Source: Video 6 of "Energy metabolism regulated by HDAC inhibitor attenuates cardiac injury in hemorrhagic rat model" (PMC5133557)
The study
The authors use haemorrhagic rats and chemically hypoxic rat cardiomyoblasts (H9c2 line) to test what the HDAC inhibitor valproic acid (VPA) does to energy metabolism and mitochondria, and whether the mitochondrial proteins MCL-1 and Tim50 are involved.

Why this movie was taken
It is one of a set of live recordings comparing control, MCL-1-silenced and Tim50-silenced cells, each with or without VPA. Here H9c2 cells carry a non-targeting (control) siRNA and receive VPA under hypoxic injury; the paper's hypoxia model uses cobalt chloride (CoCl2), but the exact schedule for filming is not given in the text available. Green shows mitochondria; the dye is not named there, so what its brightness reports is uncertain. Single panel, DeltaVision fluorescence microscope. The printed clock runs from 0 to about 9 h over 55 frames, so about 10 min apart. Scale bar 25 µm.

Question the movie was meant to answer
What happens to the mitochondria of control-siRNA cells over several hours of hypoxic injury when VPA is present?

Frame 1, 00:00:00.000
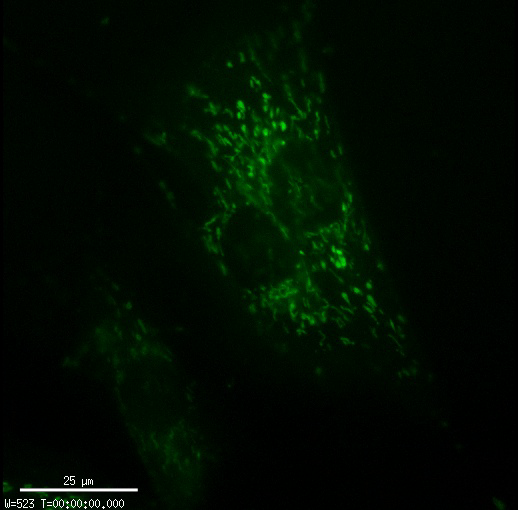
These H9c2 cardiomyoblasts depend on mitochondria that constantly fuse, divide and ride along microtubules, and the balance between fusion and fission sets whether they form long threads or short fragments. Cobalt chloride mimics hypoxia chemically: it stabilises HIF-1α while oxygen is still present, and in other work it raises oxidative stress and often tips mitochondria toward fragmentation. MCL-1 acts at the outer membrane against cell death and, in the matrix, supports inner-membrane structure and fusion; Tim50 helps import proteins across the inner membrane. With the control siRNA both should be at normal levels, so this movie tests how mitochondria fare when VPA can act through them.

At the start the main cell is spread and its mitochondria are discrete, with little diffuse signal between them. Most are short rods a few micrometres long, mixed with some longer threads and rounded or ring-like bodies, so the population is already partly fragmented, though whether from injury or as this cell's baseline one frame cannot say. They crowd around two dark ovals, probably nuclei of a binucleate cell or of two overlapping cells, and thin out toward the tips. A neighbour's mitochondria are much dimmer, which could reflect dye loading, membrane potential or focal depth.

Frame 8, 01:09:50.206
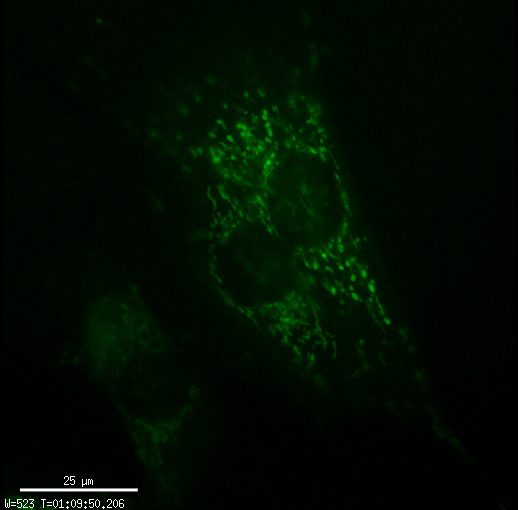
The main cell draws its mitochondria inward over this first 70 minutes without collapsing its network into uniform fragments. Organelles that reached into its broad upper end become sparse and faint, while others crowd against that side of the upper nucleus and line both nuclear edges in thin chains. Hypoxic tumour cells gather mitochondria around the nucleus in a HIF-1α-dependent way, but that was seen after three days (PMC5406405), so a shift this quick more probably reflects dynein transport along microtubules or retraction and thickening of that end of the cell. Some of the fading is probably loss of focus.

Rods and dots still coexist with threads several micrometres long, so fission has not overtaken fusion. The signal stays confined to the organelles, though without knowing the dye this cannot confirm membrane potential. The two nuclei stay about 17 µm apart, which suits a binucleate cell but equally two overlapping cells. The dim neighbour develops a hazier patch beside its nucleus, perhaps from rounding up or dye leaving its mitochondria.

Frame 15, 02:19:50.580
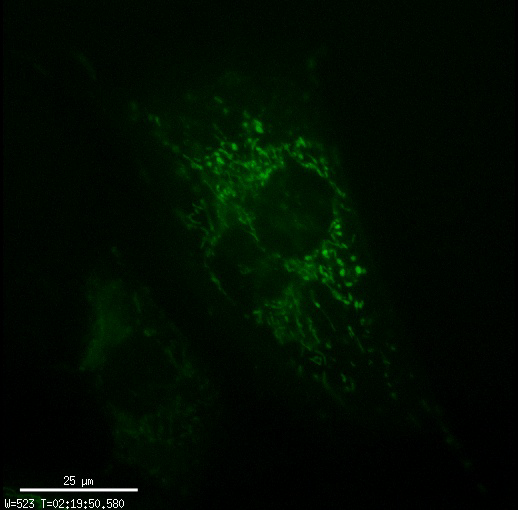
The main cell keeps remodelling a living network instead of continuing to collapse it around the nuclei. Mitochondria thin out further above the upper nucleus, but others line up toward the upper-left flank, and rods and threads spread into the tapering lower half. This two-way redistribution weakens a simple dynein-driven retreat and fits microtubule transport in both directions, with cell-shape change probably contributing. The upper nucleus shifts a few micrometres toward the tail, while the outline of its partner becomes less clear as mitochondria lie across its edge, perhaps because it is tilting or being overlapped.

Fine threads run beside swollen-looking dots and small loops to the right of the nuclei, so fragmentation is local and more than an hour of further exposure has not made it general. Without an untreated comparison, this cannot be credited to VPA.

The dim neighbour spreads mitochondria around its nucleus and into a broader lower end. Its hazy patch persists without engulfing the cell, which makes progressive dye leakage less likely.

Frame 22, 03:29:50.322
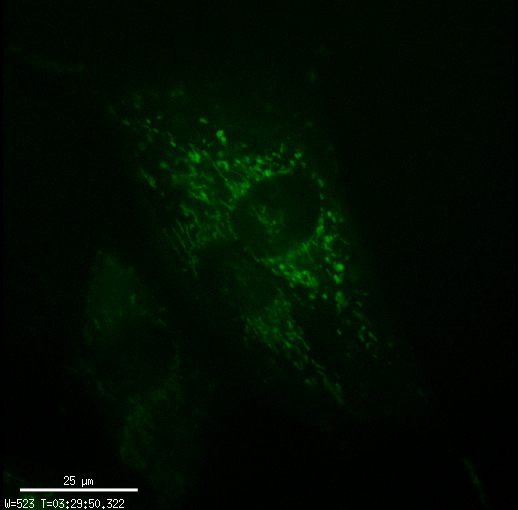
The main cell shifts its cell body sideways and carries its mitochondria along, keeping a mixed network about three and a half hours in. The upper nucleus, the bright clump above it and the swollen dots on its far side all move several micrometres toward the left flank, so much of this redistribution is probably bulk movement of the cytoplasm, with less to attribute to microtubule motors than I proposed earlier.

Local rearrangement continues within that drift. Straight rods line up in parallel on the left flank, probably along microtubules, while the mitochondrial chain on the outer edge of the lower nucleus disappears, through movement or loss of focus. Short threads also cross the upper nucleus, most likely above or below it.

Swollen dots remain beside intact threads, so fragmentation still has not become general. The dim neighbour's mitochondria become harder to resolve as its hazy patch spreads and fades; thickening, dye loss or declining potential could each explain that.

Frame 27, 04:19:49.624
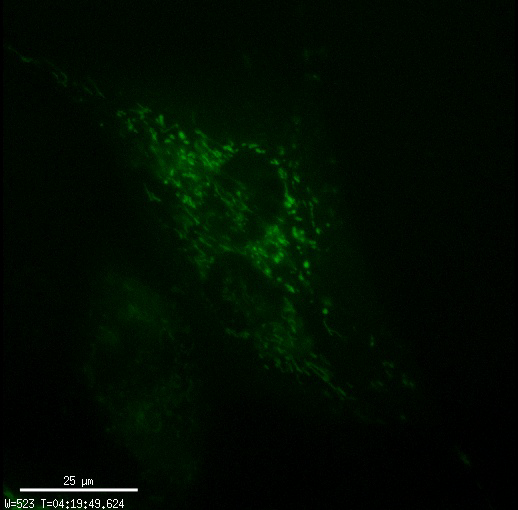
The main cell is probably polarising toward its upper-left process. Between about 3:40 and 3:50 the scattered mitochondria of its upper shoulder form a straighter-edged wedge leading into that process, where threads and a small loop then come into view. A faint process was already there, so mitochondria may have travelled in along microtubules or come into focus.

From about 3:50 the far edge of the upper nucleus shifts toward the process by several micrometres, with the mitochondria beside it following, while the lower nucleus stays roughly in place. This qualifies my bulk-drift reading: actomyosin or microtubule motors may be pulling one nucleus, and two overlapping cells become somewhat more plausible.

Dots and short rods dominate the far side of the upper nucleus, but threads persist near the tail, and the large swollen bodies are less prominent. Fragmentation therefore remains local. The neighbour's signal becomes more uniformly diffuse, which still cannot separate dye loss, depolarisation and defocus.

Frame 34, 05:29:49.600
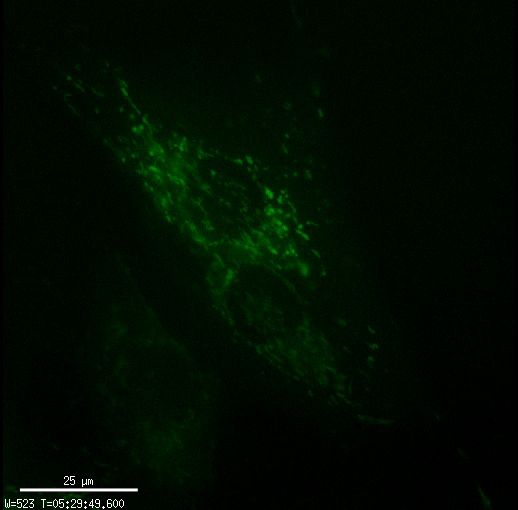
The main cell extends its polarity toward the upper-left process, whose base now carries mitochondria across a width of about 12 µm, where at 4:20 they ran in narrow single file. From about 5:00 the wedge loosens into rods and short threads that advance along the process, while its far, thin tip loses visible mitochondria. The cell is probably widening the process as a leading protrusion and supplying it along microtubules; tip retraction or defocus could explain the emptied end.

The two nuclei creep apart, from about 20 to 23 µm: the upper one continues slowly toward the process and the lower one slips roughly 3 µm tailward. A few faint mitochondria scatter into the thin cytoplasm on the far side of the upper nucleus, near the cell's old upper-right corner, so the spread sheet stays in place while most organelles leave it. Threads again curve along the lower nucleus's edges, suggesting its missing chain had moved or left focus and was not destroyed.

Dots and short rods still cluster on the upper nucleus's far side while threads cross it, so fragmentation remains local. Individual organelles look somewhat dimmer, but bleaching could do this as readily as falling potential. The neighbour stays dim and diffuse.

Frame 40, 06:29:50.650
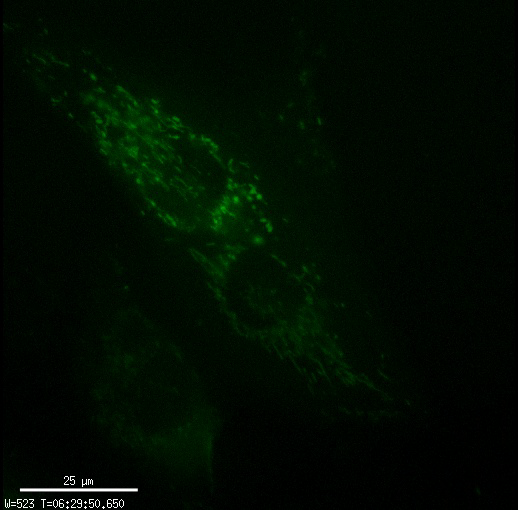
The upper nucleus speeds up toward the upper-left process, travelling about 9 µm in the hour, and its mitochondria move with it, while the lower nucleus barely moves. The cluster on its trailing side advances about 10 µm, mostly after 5:50, and organelles also reach further along the process. Behind it, about ten mitochondria remain near the old upper-right corner, in a thin sheet of cytoplasm whose straight edge still runs from that corner to the tail. The mitochondria-rich body is therefore moving away from ground the cell has not yet released.

By 6:30 a sparse, pinched zone separates the two perinuclear populations, with only a few mitochondria bridging it. The lower population is more threadlike, fans in parallel toward the tail, and is now clearly dimmer than the upper. That difference suggests two closely apposed or overlapping cells, but the sheet flanks both nuclei without a visible break, so one elongating cell remains possible.

Around the upper nucleus, dots and short rods still coexist with threads, so neither population has fragmented uniformly. The dim neighbour again shows faint, discrete mitochondria around its nucleus, so its earlier blur was at least partly focus or thickness and not complete dye loss.

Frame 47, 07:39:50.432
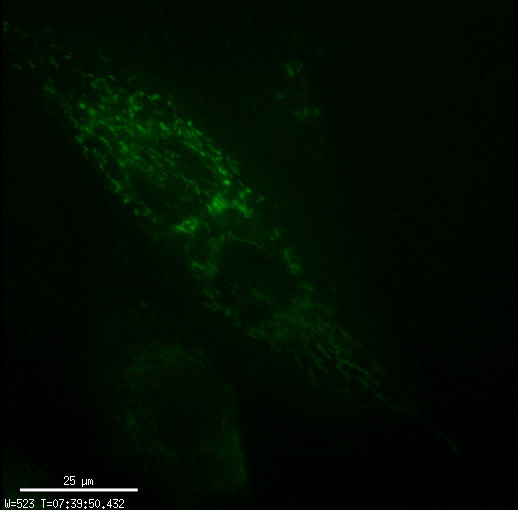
The separation of the two perinuclear populations stops. The upper nucleus gains about 3 µm until 7:10 and then slips back, while the lower one drifts some 4 µm toward it, with a long thread still curving over its leading edge. The dark zone between them, clearest around 6:50–7:00, narrows again. This weakens the idea of polarising in opposite directions: both may be following the upper-left process, as linked or overlapping cells or as one elongated cell. A fine thread now visible far down the tail suggests it is being drawn out behind.

The old upper-right corner still holds its ten or so mitochondria, and the thin sheet beside both nuclei keeps its straight edge, so that trailing part of the cell is probably still attached.

Around the upper nucleus, rods keep a weak alignment with the cell's long axis, probably on microtubules, and the trailing cluster draws into two bright clumps by 7:40, which could be crowding behind the nucleus or early aggregation. Short rods, dots and threads stay in similar proportions, so fragmentation is still incomplete.

The dim neighbour advances its sharp edge about 6 µm and keeps mitochondria ringed around its nucleus, so dimness here does not mean a dead cell.

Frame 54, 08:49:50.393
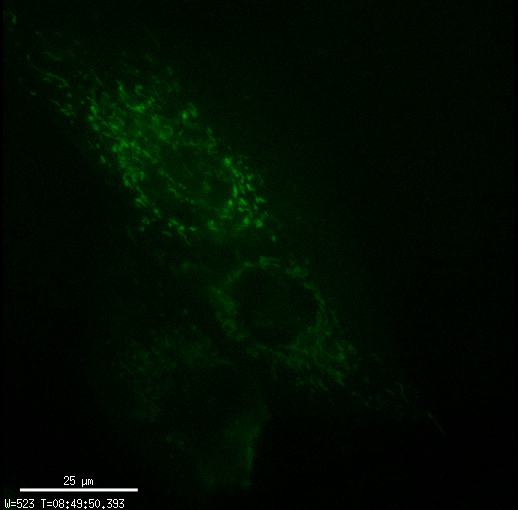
The cell withdraws its old upper-right corner. Between 7:40 and 8:20 the mitochondria left there travel about 12 µm in the first half hour and then join those on the upper nucleus's flank, while the thin cytoplasm they occupied fades by about half. Release of a trailing adhesion followed by contraction would carry organelles and cytoplasm in together; dynein transport alone would not explain the thinning sheet.

Over the same period both nuclei reverse toward the tail, the lower by about 7 µm, mostly before 8:00, and the upper by about 3 µm. Moving the same way again, they behave as if mechanically linked, although the gap between them widens slightly because the lower goes further. The lower nucleus keeps its own nearly complete mitochondrial ring, and few organelles cross the gap. Mitochondria thin out along the tail, perhaps through retraction or inward transport.

The two trailing clumps loosen into separate rods by 8:00, so they were transient crowding and not lasting aggregation. Around the upper nucleus dots, short rods and threads persist in much the same mix, so nearly nine hours in, fragmentation is still partial. The dim neighbour pushes its sharp edge closer to the lower nucleus and keeps some faint, discrete mitochondria.

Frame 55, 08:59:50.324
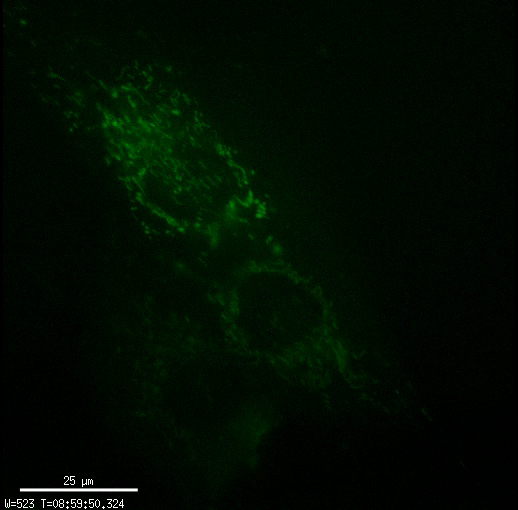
The mitochondria around the upper nucleus keep their mixed forms over these last ten minutes. Strands show along both long sides of that nucleus where shorter pieces lay at 8:50, but the population as a whole holds the same share of rounded and elongated organelles. A small shift of focal layer or local realignment along microtubules is therefore likelier than a burst of fusion; bodies at the trailing edge have also blurred.

The lower nucleus keeps its mitochondrial ring and slips another 1.5–2 µm tailward, with threads along its flank. A few blurred organelles enter the gap, so one elongated cell is not excluded. The neighbour's edge advances about 2 µm more, bringing its own nucleus close to the lower one.

At nine hours, mitochondria remain discrete and fragmentation is partial, no further advanced than in the first hours. This control-siRNA cell, or pair, tolerates the exposure with VPA present, but a control-siRNA cell filmed without VPA also keeps discrete mitochondria to nine hours, so survival alone cannot be credited to the drug.

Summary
H9c2 mitochondria fuse, divide and move along the cytoskeleton, so their shape and placement reflect both injury and cell movement. At the start, the main cell or cell pair held short rods, some threads and swollen or ring-like bodies around two close nuclei. By 1:10 mitochondria had drawn inward, and by 2:20 they were spreading along both ends, so there was no progressive perinuclear collapse. From about 3:50 the upper nucleus and its mitochondria moved toward the upper-left process, leaving a thin cytoplasmic sheet and about ten mitochondria near the old upper-right corner. The two perinuclear populations separated by 6:30 and partly closed up by 7:40. Between 7:40 and 8:20 the corner was withdrawn and its mitochondria rejoined the rest, while both nuclei slipped back toward the tail, the lower one further. Rods, dots and threads coexisted throughout in similar proportions. Signal dimmed gradually, which bleaching, focus or falling potential could explain. A dim neighbour stayed faint but kept remodelling and moving.

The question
Mitochondria in these control-siRNA cells remain discrete, mobile and partly elongated through nine hours, without general fragmentation, lasting aggregation or visible cell death. Frames 0:00, 2:20, 5:30 and 9:00 show this best: about a third of resolved mitochondria are rounded early and late, and strands still line the upper nucleus at the end. In the companion control-siRNA movie without VPA, the cell also lasts nine hours, but its mitochondria are more dot-like from the start and rounded ones rise from about 43% to 53%. MCL-1-silenced cells, with or without VPA, contract and turn hazy by the end. This fits better-kept mitochondrial shape with VPA, but there is one main cell or pair per condition here, the baselines differ and the CoCl2 timing is unknown, so protection is not shown. With the dye unnamed, neither potential nor ATP production can be inferred.

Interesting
First, the nuclei move from about 17 µm apart to about 33 µm, with few mitochondria bridging the gap. Two overlapping cells would explain the gap and the difference in brightness, but a thin sheet flanks both nuclei without a visible break and the nuclei later reverse together, which suits one elongating binucleate cell. I lean to two cells, with low confidence. Membrane and DNA markers, plus photoactivating mitochondria on one side to see whether they cross, would decide.

Second, the lower population starts slightly dimmer than the upper and loses about half its brightness, against a quarter for the upper; most of the divergence appears by 6:30. Membrane potential or dye retention may differ, but depth could explain it; confidence is low. Z-stacks with TMRM and a potential-independent matrix protein, ending with FCCP, would test this.

Third, the mitochondria stranded near the old corner stay there for hours and then travel about 12 µm in half an hour as the sheet thins. Release of a trailing adhesion followed by contraction is likelier than motor transport alone, with moderate confidence. Imaging paxillin and microtubules every minute, with and without blebbistatin or nocodazole, would separate them.

